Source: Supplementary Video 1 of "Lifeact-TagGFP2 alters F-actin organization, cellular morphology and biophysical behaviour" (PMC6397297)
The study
The authors deliver Lifeact-TagGFP2, a small actin-binding peptide fused to a green fluorescent protein, into cultured human bone marrow mesenchymal stem cells (hMSCs) with adenoviral vectors. They test whether the amount of probe in a cell is related to its shape, cytoskeleton, mechanics and movement.

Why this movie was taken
It is the untransduced control for two companion movies of cells given the virus at multiplicity of infection 250 or 500. These cells received no Lifeact-TagGFP2. Left panel: transmitted-light view of the cells (it looks like phase contrast; the paper does not name the mode). Right panel: apparently the green fluorescence channel of the same field, where Lifeact-TagGFP2 would appear if present. Live imaging on a Lumascope 720 at 10x, one frame per hour for about 4 days (94 frames). No clock or scale bar is printed.

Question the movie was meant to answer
How do hMSCs without the probe look and behave, including any movement, over several days in culture?

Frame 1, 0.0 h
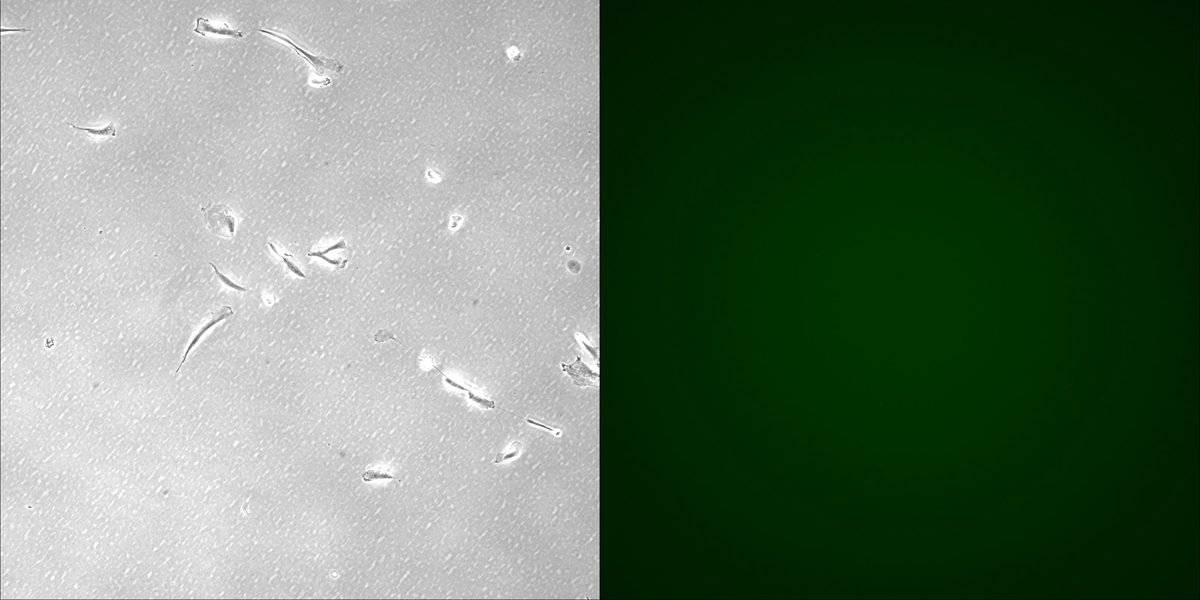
Human bone marrow mesenchymal stem cells are adherent, fibroblast-like cells that crawl by coupling their actin cytoskeleton to the substrate. In such cells generally, Arp2/3-branched actin pushes a lamellipodium forward, integrin adhesions grip, and myosin II pulling on stress fibres draws in the rear. Lifeact binds these same filaments, so a high dose might disturb that cycle; this probe-free control shows how the cells spread, move and divide without it.

Here the cells are sparse, so most have open substrate around them and little contact to restrain movement. Many are already polarised: spindle-shaped bodies, some broad at one end and drawn to a long tail at the other, suggest a front and a rear, though one frame cannot prove direction. One forked cell appears to extend two arms at once, unless it is two cells touching. Fine threads run between several cells in a row and could be trailing tails, retraction fibres or thin contacts. A few cells are compact and phase-bright, so weakly spread; they may be newly attached, entering mitosis or dying, and later frames should separate these. The fluorescence channel shows no cell-shaped signal, only a smooth background glow, as expected without Lifeact-TagGFP2.

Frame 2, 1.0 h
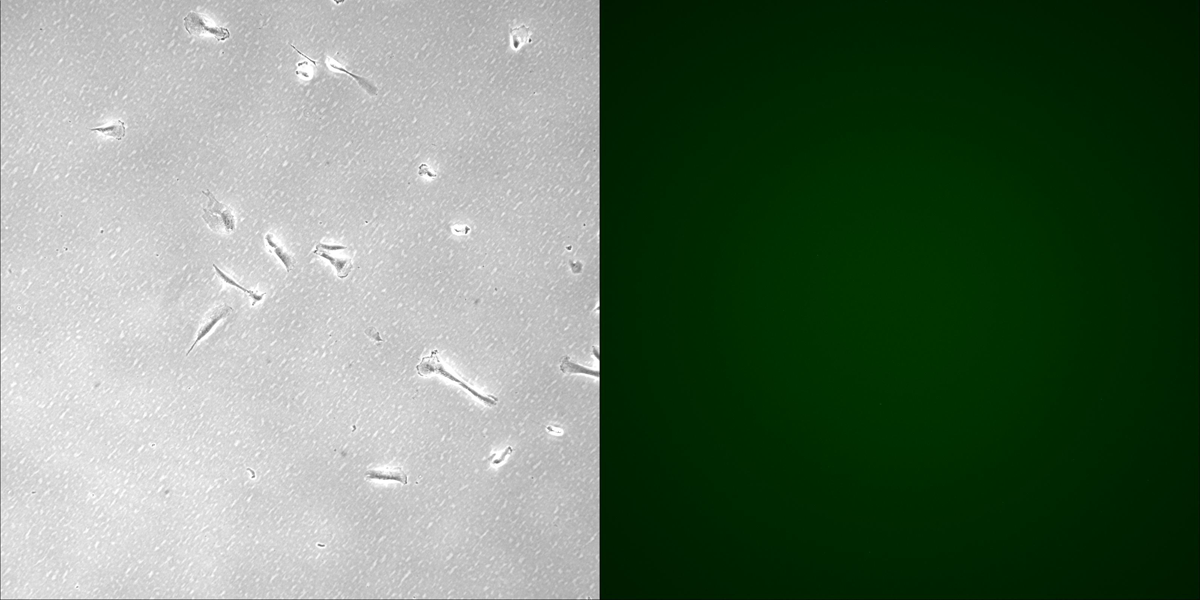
The cells are actively crawling, and front and rear do not move in step. The long cell near the top shifts toward its broad end, while its trailing end moves even further and the cell shortens. This supports the broad-front, tail-rear reading and fits myosin II contraction freeing the rear. A thin thread remains along its former flank, detached from the body: either tail left stuck to the substrate or a process of the compact cell beside it. The large spindle left of centre draws in its tail while its broad end barely moves, and the small cell at far left shortens its tail as its front fans out, probably by Arp2/3-driven protrusion.

Where a phase-bright round cell sat beside an elongated neighbour, there is now a ruffled, spread end continuous with a long body. The round cell probably respread, though one cell may overlap another. Other compact cells change outline but stay poorly spread, and one short rod has rounded up; no division is evident. The green channel still shows no cell signal.

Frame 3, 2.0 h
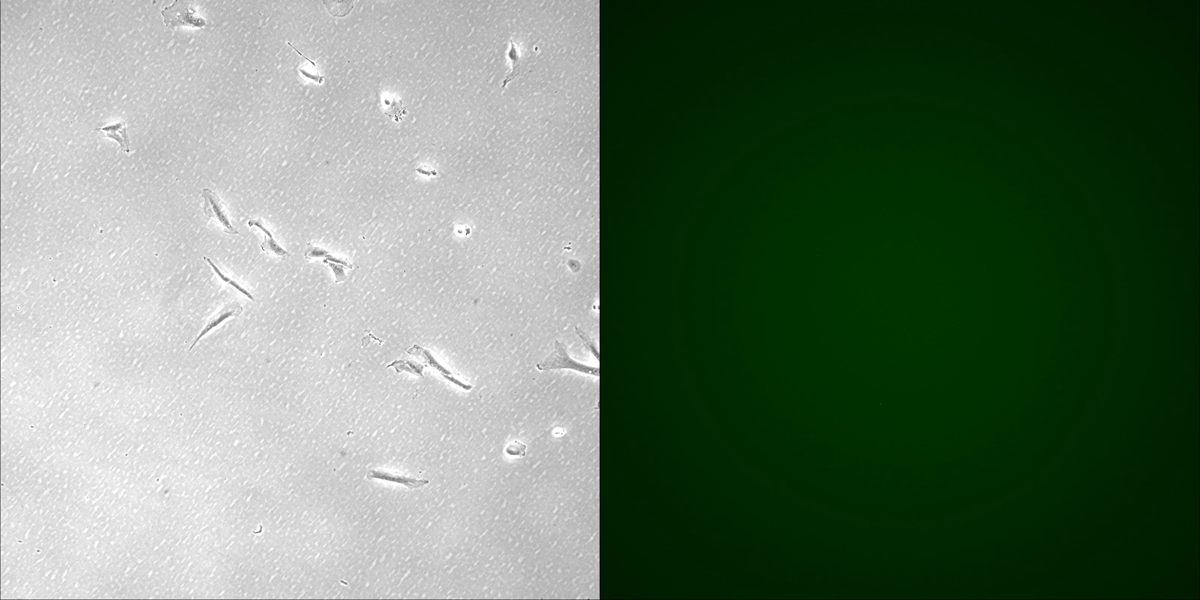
Shape in these hMSCs is being rebuilt within an hour, and rounding works in both directions. The long cell near the top has apparently moved on toward its broad end and contracted into a phase-bright body with a ragged, possibly blebbing margin, while the rounded cell beside it has become a short spindle. The compact cell at upper right has also elongated. Weak spreading was therefore temporary in at least some cells, probably as adhesions and actomyosin tension turned over. The new round cell could be retracting, entering mitosis or dying; no daughters are visible yet.

The ruffled head and long body now look like two cells, so the earlier continuity was probably contact or overlap. The forked cell likewise resolves into two cells in contact. The cell at lower centre has narrowed into a spindle, whereas the large tailed spindle left of centre barely changes, so motility varies between neighbours. Still no cell-shaped green signal.

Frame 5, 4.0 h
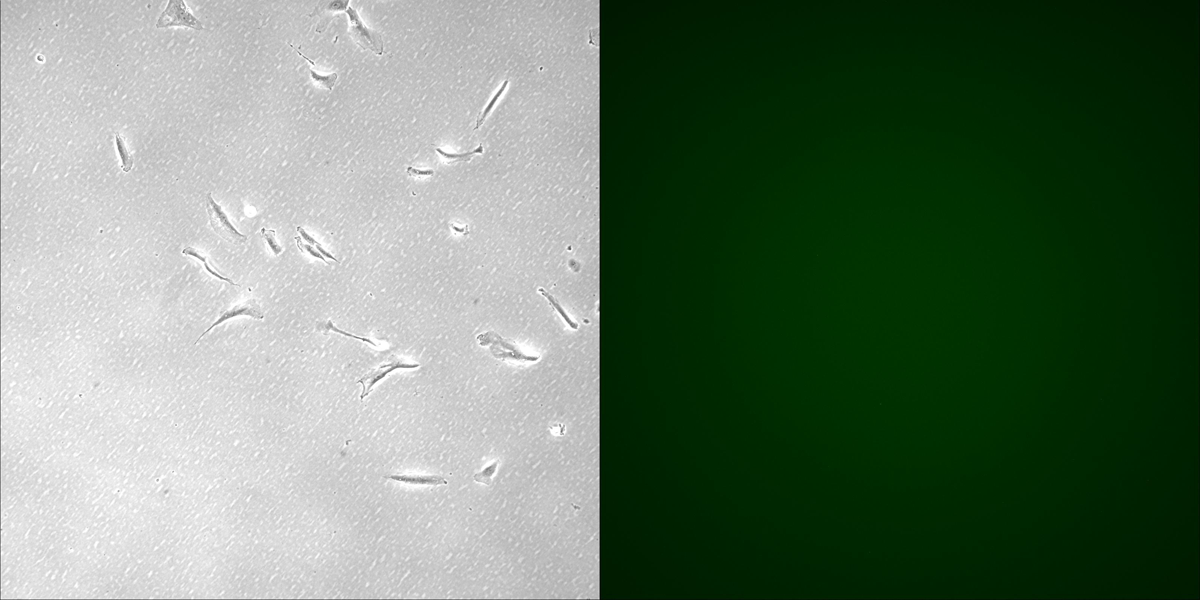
Crawling here proceeds as extend, then release. The cell at the right edge first stretches into the field behind a broad front, then within the next hour shortens sharply and brings its whole body into view. Its rear adhesions probably yielded once myosin II tension outgrew their grip.

In the lower-centre pair, one cell sends out a thin process ending in a flat, lamella-like paddle, then draws in its opposite end and separates from its neighbour. A thin patch already lay where the paddle appeared, so part of that structure may have been there before.

The blebby cell near the top elongates again and ends as one curved spindle with a small flared tip. That favours transient retraction over death, and no division is visible. One compact cell at lower right has also spread and moved, while another stays round. A bright, blurred body near the left-centre cluster may be a detaching cell. No cell-shaped green signal appears.

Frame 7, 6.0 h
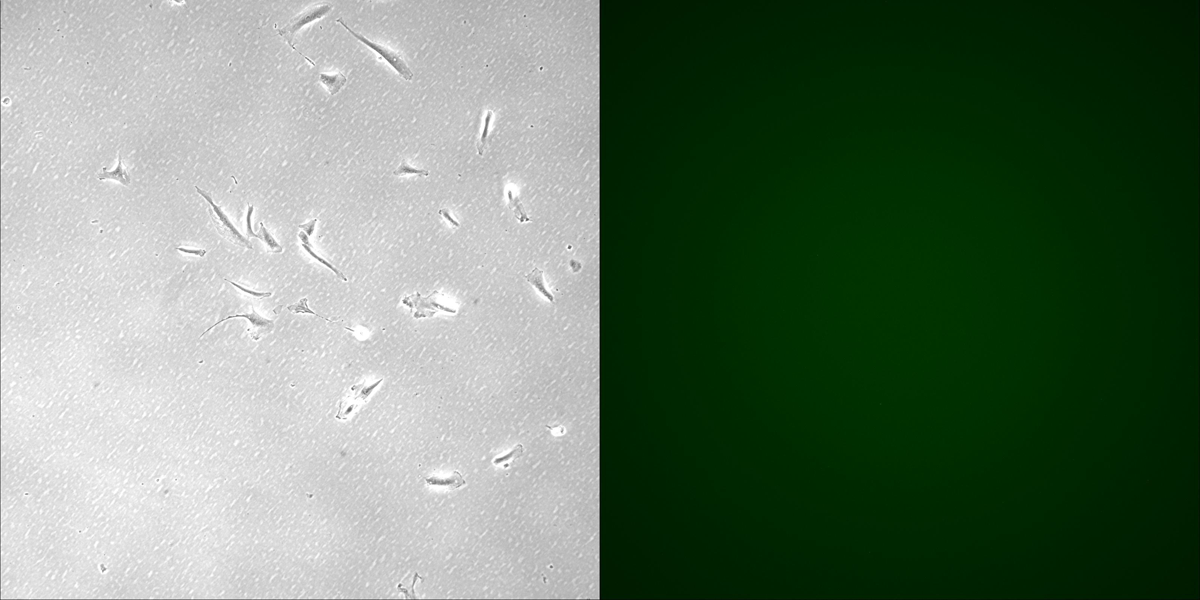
The hMSCs keep crawling and now meet and part. The broad, ruffled cell right of centre gives the clearest migration: its lamella spreads ahead first, then its narrow rear follows within the next hour, consistent with leading-edge actin assembly and rear release.

At upper right, two spindles join end to end at 5 h and are apart by 6 h. The lower one is left with a phase-bright, retracted end facing its former partner. In fibroblasts, contact inhibition of locomotion can cause such recoil, but one encounter cannot establish it here.

The paddle first widens, then shrivels, while its tether to a bright, rounded body thins and becomes beaded. Probably a retracting cell is straining a process, though two linked cells remain possible. The waisted spindle at left resolves into two cells; without visible mitotic rounding, separation of neighbours is likelier than division.

The blurred body I suspected was detaching becomes a thin spindle, so it more likely reattached. Green stays background only.

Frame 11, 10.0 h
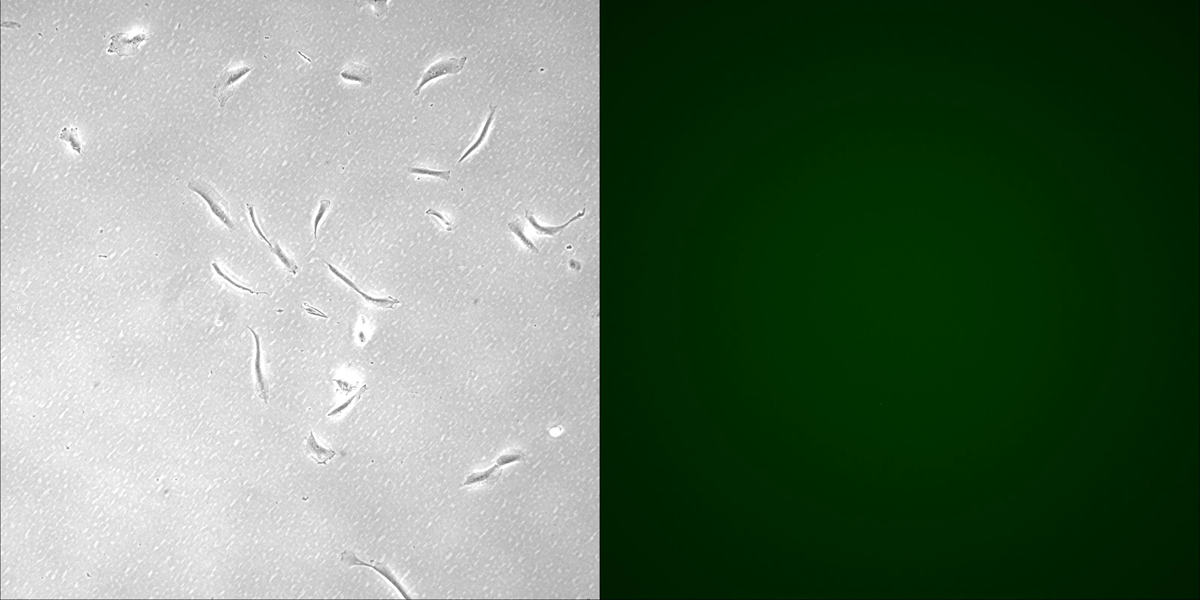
The hMSCs keep migrating, and several change direction rather than gliding straight. The broad, ruffled cell right of centre runs down past the rounded cell at 7–8 h, then reaches the lower-centre spindle and contracts into a phase-bright body beside it, probably because contractility now outweighs protrusion. The tailed cell left of centre, almost static earlier, loses its long tail within one hour and realigns before stretching into a new spindle. The long cell near the top shortens at 8–9 h and spreads a broad lamella, consistent with rear release followed by renewed actin-driven spreading.

The paddle loses its tether by 7 h and shrinks where it lies, so it now looks more like a fragment torn from the rounded cell than a crawling cell, though a small cell remains possible. At upper right the lower of the two spindles that had parted pushes a broad protrusion back toward its former partner at 8 h without reaching it, then meets a different cell, which crawled in from below, at 9 h. Any contact-triggered recoil therefore did not set a lasting direction.

The persistently round cell at lower right never spreads and may be unhealthy. No division is evident, and green stays background only.

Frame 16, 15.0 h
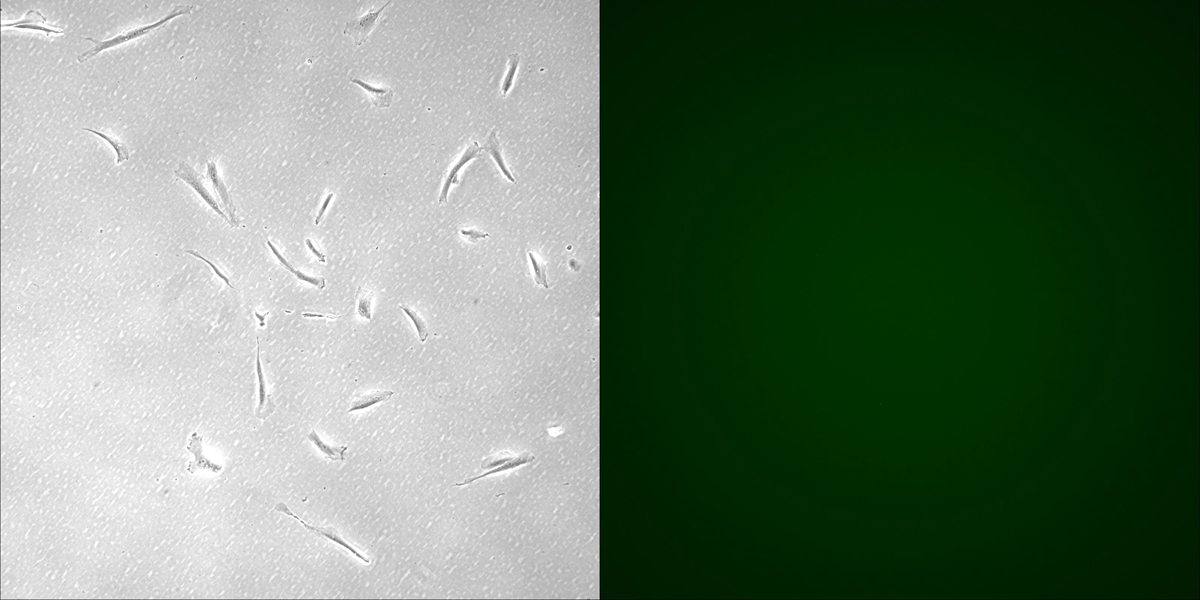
The hMSCs keep cycling between contraction and spreading, and contact rarely stops them for long. The ruffled cell that contracted beside the lower-centre spindle leaves as a compact, phase-bright body, travels several body widths toward the lower left, then spreads again by 15 h. Its contraction was evidently a pause, and weak adhesion may let it move fast.

The central bent cell now resolves into two spindles. They touch a bright neighbour at 11–12 h, then disperse in different directions, so this was probably contact rather than division. Meanwhile the long cell near the top stretches, collapses within an hour into a ruffled body, crawls down to a horizontal spindle and apparently lies along it. Another cell descends beside an elongated neighbour and aligns with it, perhaps through contact guidance.

A small cell right of centre rounds fully at 13 h but re-elongates as one cell, arguing against completed mitosis. The persistently round cell stays unspread. Green remains background.

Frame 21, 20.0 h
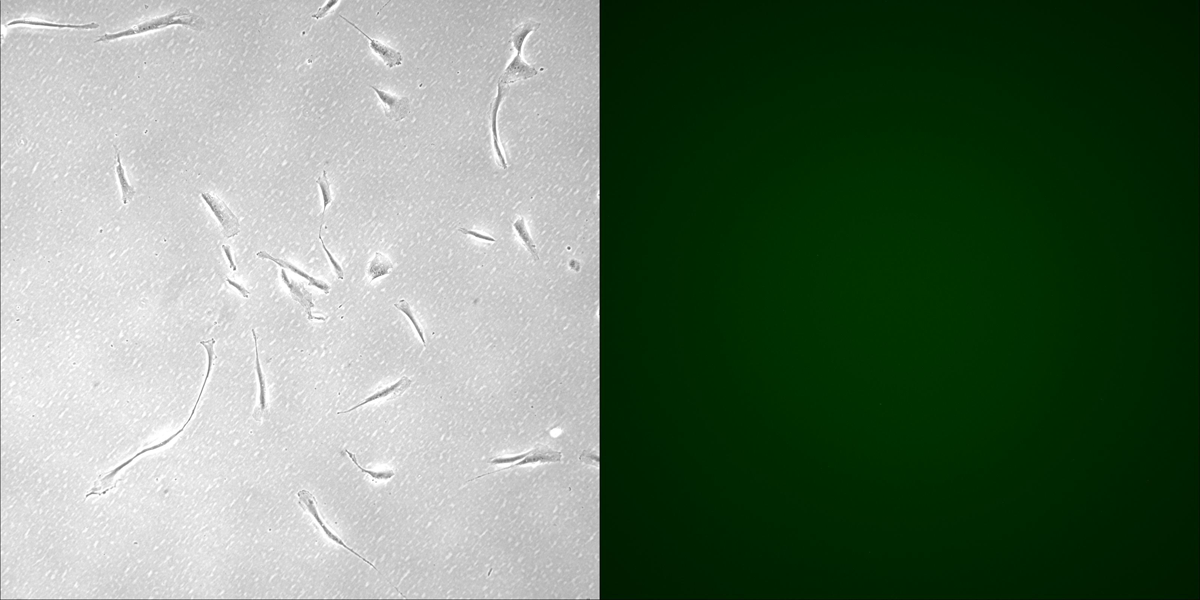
Polarity, not just contractility, now separates these hMSCs. The ruffled cell at lower left, last seen respreading, becomes a curved spindle by 17 h and keeps lengthening to 20 h, ending as a thin strand with a small flared tip at each end. Probably two opposing protrusions are pulling on one body, and because neither end yields as a rear, the cell stretches instead of travelling. By contrast, a cell near the top advances with a broad front and pays out a single long tail, as a settled front-rear axis would predict.

Contacts remain temporary. One of the two aligned cells left of centre slides ahead, briefly forms an end-to-end pair, then leaves to join the central spindle. At upper right, a spindle shortens, swings away from its partner and reaches the cell above, forming a loose chain. Two small central cells touch, rearrange and part; they were two beforehand, so this is not division. The tailed lower-centre cell barely moves. Green remains background.

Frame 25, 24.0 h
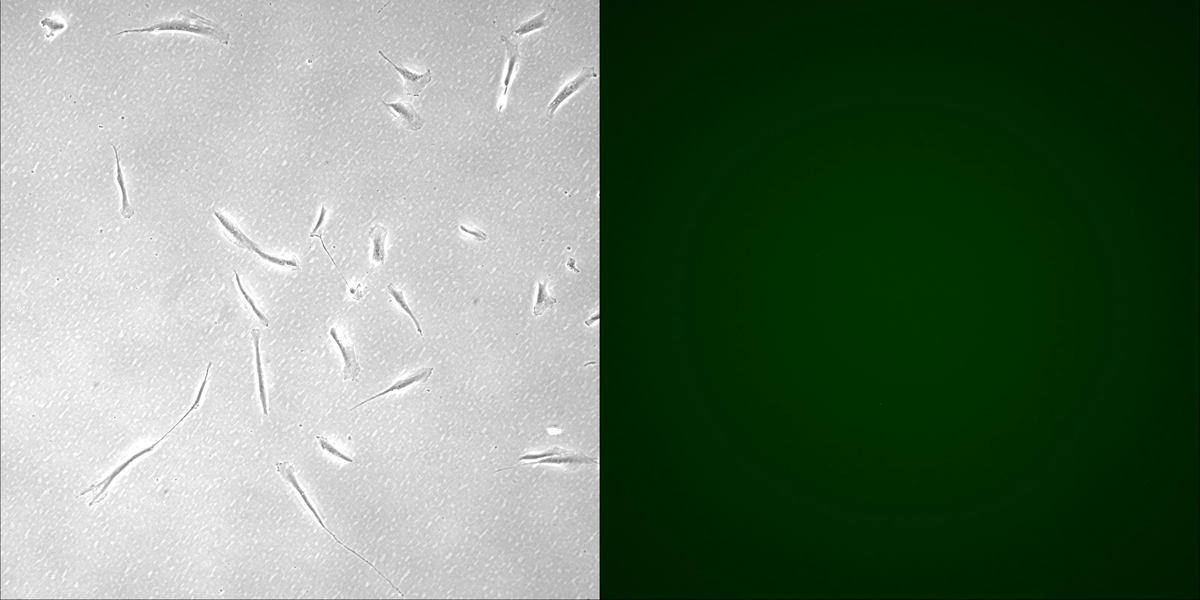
The hMSCs keep breaking contacts by pulling their own ends free. At upper right, the broad middle cell turns and spreads away from its partners, while the lower cell's far end contracts into a phase-bright knob by 23 h. Within the next hour the broad cell has left as a separate spindle near the edge, probably after leading-edge traction overcame its remaining attachment.

Contraction is again reversible in the spindle right of centre: it collapses to a compact body by 21 h and re-elongates by 24 h as one cell, so this was not mitosis. A thin neighbour shrinks to a ragged body in the last hour, with a straight thread, probably a retraction fibre, leading to the cell above; whether it recovers is open.

The stretched strand at lower left loses its upper flare and withdraws that end while the opposite tip forks, suggesting its tug-of-war is tipping. The two small cells left of centre now read as one spindle, so they may have been one thin-waisted cell. Green remains background.

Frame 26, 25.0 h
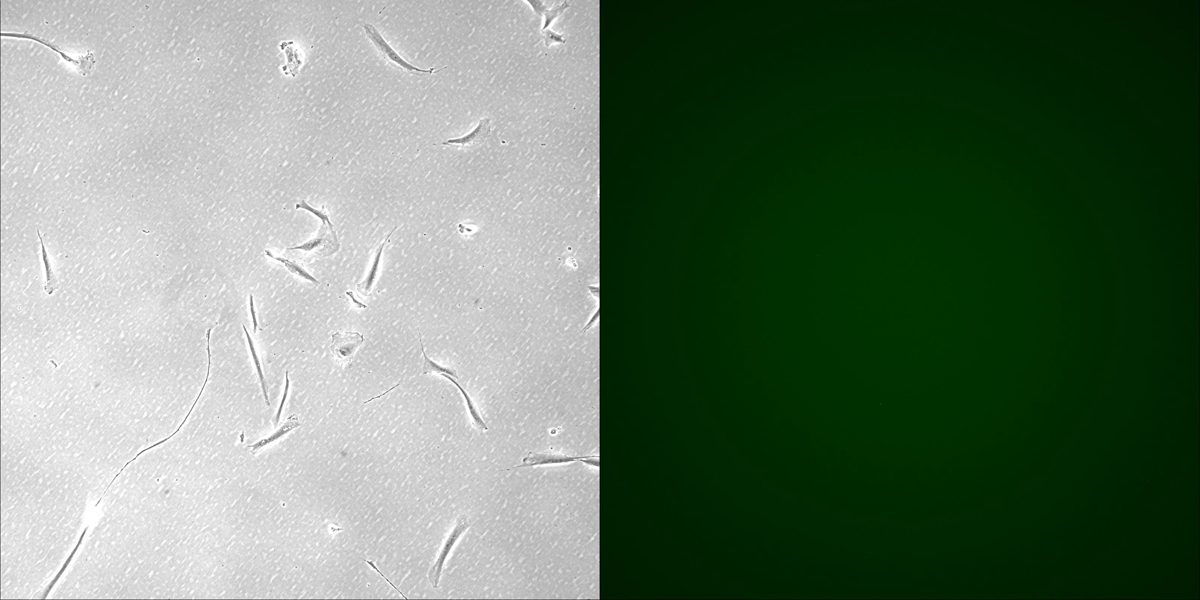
The hMSCs are rearranged far more than in any earlier single hour: cell outlines share only about a fifth of their combined area with the previous frame, against roughly two-fifths or more in each earlier hour, and about as little as after six hours of crawling earlier. Several neighbours are nearly unmoved, including the vertical spindle left of centre and the right-edge pair, so a field shift does not explain it. Both companion movies break at this same frame, so a recording gap or a disturbance common to the run, such as a medium change, is likely; identities are less certain.

The stretched strand at lower left now has a thick body beyond the formerly forked tip and a very long, thin tail behind it. Its upper end, withdrawn over the previous hours, again reaches almost to its earlier farthest point, so that retraction reversed. A phase-bright mass where body meets tail may be a contracted region or a second cell.

Thin segments lie where two tailed cells' tails had been, right of centre and at lower centre, suggesting bodies tore away because rear adhesions outlasted the tails. One central cell flattens into a ruffled fan, and the long central spindle is replaced by a cluster; neither proves division. Green remains background.

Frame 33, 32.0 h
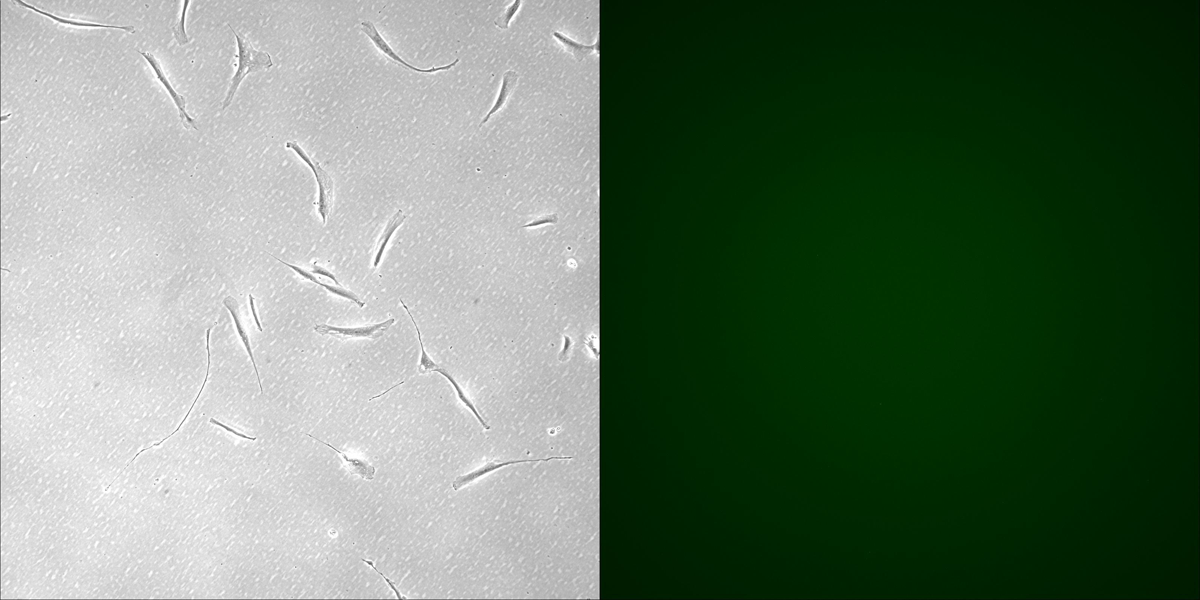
The hMSCs resume steady crawling, but more slowly. The first hour still brings an unusually large rearrangement; after it, cell bodies shift only about half as far per hour as during the first day. Both companion movies slow after the same break, so altered conditions or timing across the run may contribute, not only ageing of these cells.

At lower left, the bright mass and thick body leave the field without the long strand. Its upper end stays anchored while its lower end shortens slightly, so it is a torn-off tail or a separate thin cell, and my reading of one cell's long tail was too firm.

Front-led migration is clearest at lower right, where a cell advances its broad lamella steadily away from its neighbour, paying out a tail that is finally free. By contrast, the central fan becomes a spindle with two spread ends by 26 h and barely travels.

Poor spreading again reverses: the blebby cell near the top and two ragged cells re-elongate. At the right edge, one multi-pointed outline at 28 h becomes two separate bodies at 29 h, which touch at 30 h and are apart again by 32 h. No mitotic rounding is seen, so two overlapping cells separating is likelier than division, which stays possible. Green remains background.

